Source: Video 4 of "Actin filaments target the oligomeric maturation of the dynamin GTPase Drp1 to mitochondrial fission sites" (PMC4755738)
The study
The authors use live-cell microscopy in human U2OS osteosarcoma cells to ask how Drp1, a protein needed for mitochondrial fission, assembles on mitochondria, and what controls this.

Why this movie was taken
It is part of the basic description of Drp1 dynamics on mitochondria; no drug treatment is mentioned for it. The cells (gDrp1-U2OS) stably express GFP-Drp1 (green), with endogenous Drp1 partly suppressed by shRNA. Bright green spots (puncta) probably represent Drp1 oligomers. Transiently expressed mCherry-mito7 (red) labels mitochondria. Single panel, live confocal, one z-plane, one frame every 3 s; the printed clock (min:sec) runs from 00:00 to 00:51. Scale bar 1 µm.

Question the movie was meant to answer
How do the number, position, brightness and shape of Drp1 puncta on a mitochondrion change over time, if at all, and does the mitochondrion itself change?

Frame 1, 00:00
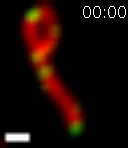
Drp1 is a soluble dynamin-family GTPase that cycles between the cytosol and mitochondria. From other work, receptors such as Mff recruit it to the outer membrane, where it oligomerizes around the tubule, and GTP hydrolysis then drives constriction [PMC6286342]. Actin and ER contacts help set where this happens. Only a fraction of Drp1 assemblies lead to division [PMC5970238], so a punctum marks assembled protein rather than a committed fission site. The movie asks whether these assemblies stay fixed, grow, shrink, move or merge over less than a minute, and whether the tubule responds.

At the start, this mitochondrion already carries several Drp1 assemblies of unequal size. Its matrix, filled with mCherry-mito7, forms a loop about 1.5 µm across, joined on one side to a stalk about 3.5 µm long with a free tip, and on the far side to a dimmer tubule that leaves the view. The strongest GFP-Drp1 punctum sits on the far shoulder of the loop. About half as much lies in each of three others: one at the stalk's tip, perhaps left from an earlier division, and a pair about 0.8 µm apart where loop meets stalk. Fainter ones, probably smaller oligomers, lie along the sides. The matrix is brightest where the loop's arms converge and falls to the ordinary stalk level beneath the stalk-side punctum, so nothing there yet points to a narrowed neck. The matrix is continuous, so no division is evident.

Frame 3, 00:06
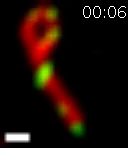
Drp1 is concentrating at the junction between loop and stalk, where one large assembly has replaced the two intermediate puncta. The switch took no more than 3 s: by 00:03 a single, much brighter punctum occupied the stalk-side position, and by 00:06 it had lengthened to about 1 µm, lying obliquely across the tubule. The pair may have merged as one oligomer slid along the outer membrane, but merging alone is not enough: the new assembly holds about twice the GFP-Drp1 signal of the two puncta together at 00:03, and more at 00:06. Extra Drp1 must therefore have joined, from the cytosol or from elsewhere on the membrane, unless some of it was out of focus before.

Elsewhere Drp1 is leaving and reappearing. The strong shoulder punctum had largely gone by 00:03, leaving a thin patch spread along the far side of the loop, and by 00:06 this had resolved into a weak remnant on the original shoulder and a punctum on the opposite one. Drp1 therefore either spread around the loop or disassembled and reassembled. The side-arm punctum strengthened and lengthened along its arm, a small punctum appeared on the lower stalk, and the stalk-tip assembly persisted. The matrix shows no clear gap, so this accumulation has not yet produced visible division.

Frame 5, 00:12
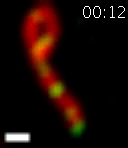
The large Drp1 assembly at the loop-stalk junction broke up or moved without dividing the mitochondrion, so even this bright accumulation was reversible. It persisted through 00:09, becoming more compact, and the change came within the next 3 s: by 00:12 only a faint patch remains there, and a smaller punctum sits about 0.9 µm down the stalk. That punctum carries only about 40% of the signal of the earlier assembly. Part of the oligomer may have slid along the outer membrane at roughly 0.3 µm/s, or it disassembled while another assembled mid-stalk; either way much of the Drp1 is unaccounted for nearby and probably returned to the cytosol. Total GFP-Drp1 on the mitochondrion fell by more than a third in this step while total matrix signal stayed level, so the whole organelle did not leave focus.

Smaller assemblies are mobile as well: the faint lower-stalk punctum moved about 0.4 µm, mostly toward the tip, over two steps, and the side-arm assembly grew, then stretched along its arm until it met the junction patch. The opposite-shoulder punctum faded away, while the tip assembly briefly brightened and persisted. The matrix stays continuous at the junction but is now 15–20% dimmer there than along the stalk, a dip that appeared by 00:09 and outlasted the large assembly. It is no narrower at this resolution, so tilt of the tubule is as likely as mild constriction.

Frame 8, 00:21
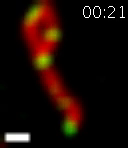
Drp1 is reassembling at the loop-stalk junction, so the earlier breakup there did not exhaust the site. The faint patch barely changed until 00:15, then strengthened at 00:18 and doubled again into a bright, compact punctum by 00:21, while its centre shifted about 0.5 µm toward the loop. Repeated assembly suggests a favoured stretch of membrane rather than a fixed point, perhaps rich in receptors or touched by ER or actin, none of which is labelled.

Meanwhile, the mid-stalk assembly travelled about 0.6 µm toward the tip by 00:18, dimming early, then stopped and faded. Its stepwise displacement supports sliding along the membrane. On the loop, the stretched assembly gathered into one bright punctum by 00:15, then dimmed as it shifted up its arm, while the shoulder assembly grew and elongated. Because neighbouring puncta gain and lose signal simultaneously, a focal shift alone is unlikely; subunit exchange, possibly through the cytosol, fits better.

The tip keeps its Drp1 while swinging sideways. The matrix remains continuous, with no division.

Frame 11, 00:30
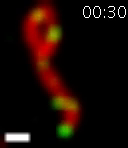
Drp1 is gathering on the lower stalk while it leaves the loop-stalk junction, and two small lower-stalk assemblies apparently merge into a larger one. By 00:24 the junction punctum had lost about half its signal and stretched along the tubule, while the two faint stalk puncta, now about 0.6 µm apart, had both brightened. By 00:27 they were replaced by one brighter, elongated assembly holding slightly more Drp1 than the two together, as fusion of neighbouring oligomers would give, and the junction had almost no visible Drp1. Simple transfer down the stalk explains only part of this: most of the lower-stalk gain came before 00:24, when it exceeded the junction's loss, and the rest of the junction Drp1 then vanished with little further gain below. Exchange with the cytosol probably contributes to both.

By 00:30 this Drp1 spans the tubule as a two-lobed band about 1 µm long, at a bend that has sharpened as the tip swung inward. Partial wrapping is possible, but Drp1 need not have caused the bend; cytoskeletal pulling could. The tip assembly dimmed, then rebrightened, and a faint junction patch has returned, again suggesting a favoured site. The matrix remains continuous beneath the band, so no division has followed.

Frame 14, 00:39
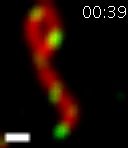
The lower-stalk Drp1 band has come apart without dividing the mitochondrion, so the fusion I inferred earlier was at most temporary. The band resolved into an elongated assembly on the inner side of the bend and a trace on the outer side by 00:33, spanned the tubule again at 00:36, and by 00:39 had separated into two unequal assemblies about 1.2 µm apart. Two neighbouring oligomers repeatedly meeting and parting would fit, as would subunits exchanging with the cytosol; rotation of the tubule in one focal plane could also mimic this. The tip remains curved inward after the split, so the bend does not need a continuous Drp1 band.

On the loop's side arm, Drp1 spread thinly along the membrane at 00:33, then condensed into a punctum about four times stronger, which moved about 0.2 µm toward the junction by 00:39. Neighbouring sites lost far less than this, so gathering of spread oligomers was probably joined by cytosolic recruitment. At 00:36 a thin trail of Drp1 ran from the loop side of the junction more than 1 µm down the upper stalk, a stretch that is usually bare; by 00:39 it had gone, leaving only weak Drp1 at the junction. Small oligomers may pass along the tubule this way, though one frame cannot show the direction. The shoulder and tip assemblies persist, and the matrix stays continuous.

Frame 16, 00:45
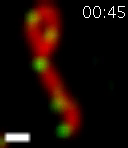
Drp1 is building up at the loop-stalk junction for the third time, strengthening the case for a favoured assembly site. The weak junction patch brightened by 00:42 and became a bright, round punctum by 00:45, about 0.2 µm farther down the stalk. The loop's side-arm assembly, about 1.5 µm away, lost about two-thirds of its signal in the first 3 s and stayed dim. Subunits may have passed between the two, but no punctum is seen crossing, so release to the cytosol and fresh recruitment is equally possible.

On the lower stalk, the two assemblies drew closer, from about 1.2 to 0.8 µm, and were linked by faint Drp1 at 00:42. By 00:45 the outer one had gone, leaving a diffuse patch on the inner side of the bend, so they either merged while losing subunits or the outer one disassembled.

The matrix beside the junction punctum is about 20% dimmer than the stalk but not measurably narrower, and a similar dip was present when the junction held little Drp1. Overlap or tilt therefore explains it as well as constriction, and no gap shows division.

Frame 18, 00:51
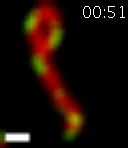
Drp1 keeps redistributing without dividing the mitochondrion. On the lower stalk, the diffuse patch became a bright band across the tubule by 00:48, then dimmed into a more compact assembly on the outer side of the bend by 00:51. Its spacing from the tip punctum shrank from about 1.1 to 0.65 µm, which supports sliding along the membrane as well as movement with the stalk, whose tip swung outward. The rapid rebrightening suggests fresh recruitment, but means the loss at 00:45 may have been partly rotation out of focus.

The third junction assembly is already spreading along the tubule and dimming, while the side-arm assembly, nearly lost at 00:48, has returned bright and elongated. The shoulder assembly also recovered as the tip dimmed, so exchange through the cytosol remains plausible, though unproven. The matrix at the junction is slightly brighter than at 00:45 but still about 15% dimmer than the stalk, so this dip has not deepened under the assembly and gives no sign of progressing constriction. Over 51 s, repeated assembly, apparent merging and movement of Drp1 produced no visible fission.

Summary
Drp1 exchanges between cytosol and mitochondria; from other work, receptors recruit it to the outer membrane, where oligomers can constrict the tubule. Here, Drp1 assemblies were continually remodelled on a looped mitochondrion with a stalk. The two junction puncta at 00:00 gave way by 00:03 to one assembly with about twice their combined signal, which was largely gone by 00:12, when a punctum with about 40% of that signal sat mid-stalk. Drp1 brightened again at the junction at 00:21 and 00:45, and was still there, more spread out, at 00:51. On the lower stalk, two puncta apparently merged by 00:27 into a band spanning the tubule at 00:30, which came apart by 00:33, re-formed at 00:36 and had separated by 00:39; Drp1 gathered there again at 00:48–00:51. The loop's side-arm assembly was bright at 00:39, nearly lost at 00:48 and back at 00:51. The tip kept Drp1 throughout. The stalk bent and partly straightened, but its matrix stayed continuous and the loop stayed closed. Sliding, merging and subunit exchange probably all contribute.

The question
Drp1 puncta change in number, position, brightness and shape within seconds, while the mitochondrion bends without visibly dividing. Appearance and loss, brightening and dimming are clear: compare the junction at 00:06, 00:12, 00:21, 00:27 and 00:45. Total matrix signal varied by about 5% while total Drp1 signal varied by as much as 70%, so the whole organelle leaving focus cannot explain it. The mid-stalk punctum's shift from 00:12 to 00:18 supports movement, and the two stalk puncta becoming one (00:24–00:27) supports merging, though it soon came apart. The movie therefore answers clearly that assemblies change, but only partly how. With 3 s sampling in one plane, sliding cannot be fully separated from disassembly and reassembly, or some local dimming from tilt. In a companion movie from the same study, a similar loop visibly springs open at its junction, so a comparable break here would have been seen. Constriction below the resolution, or division after 00:51, cannot be excluded.

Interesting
1. Large Drp1 assemblies formed at the junction three times without division, spread over about 0.7 µm, while the upper stalk just beyond was usually bare. The stretch may be rich in Mff or touched by ER or actin. Recurrence is fairly certain, its cause unknown. Imaging many junctions with labelled Mff, ER or actin, then disrupting each, would test this. In HeLa cells, a productive assembly grew for almost a minute before fission [PMC5970238]; the first junction assembly here lasted under 12 s, so short lifetime may be one reason it failed.

2. The tip held Drp1 in every frame despite dimming, whereas other sites nearly emptied. High curvature or a previous fission could explain this; I am confident of persistence, not mechanism. Photobleaching the tip would distinguish stable subunits from rapid exchange, and following tips from observed divisions would test their origin.

3. The matrix dimmed by 15–20% at the junction from 00:09 onward, whether or not much Drp1 was there, and recovered briefly at 00:27, when Drp1 was almost absent. It could be mild constriction set by something other than the amount of Drp1, or just tubule tilt; confidence is low. Imaging the outer membrane in three dimensions with Drp1 would decide.

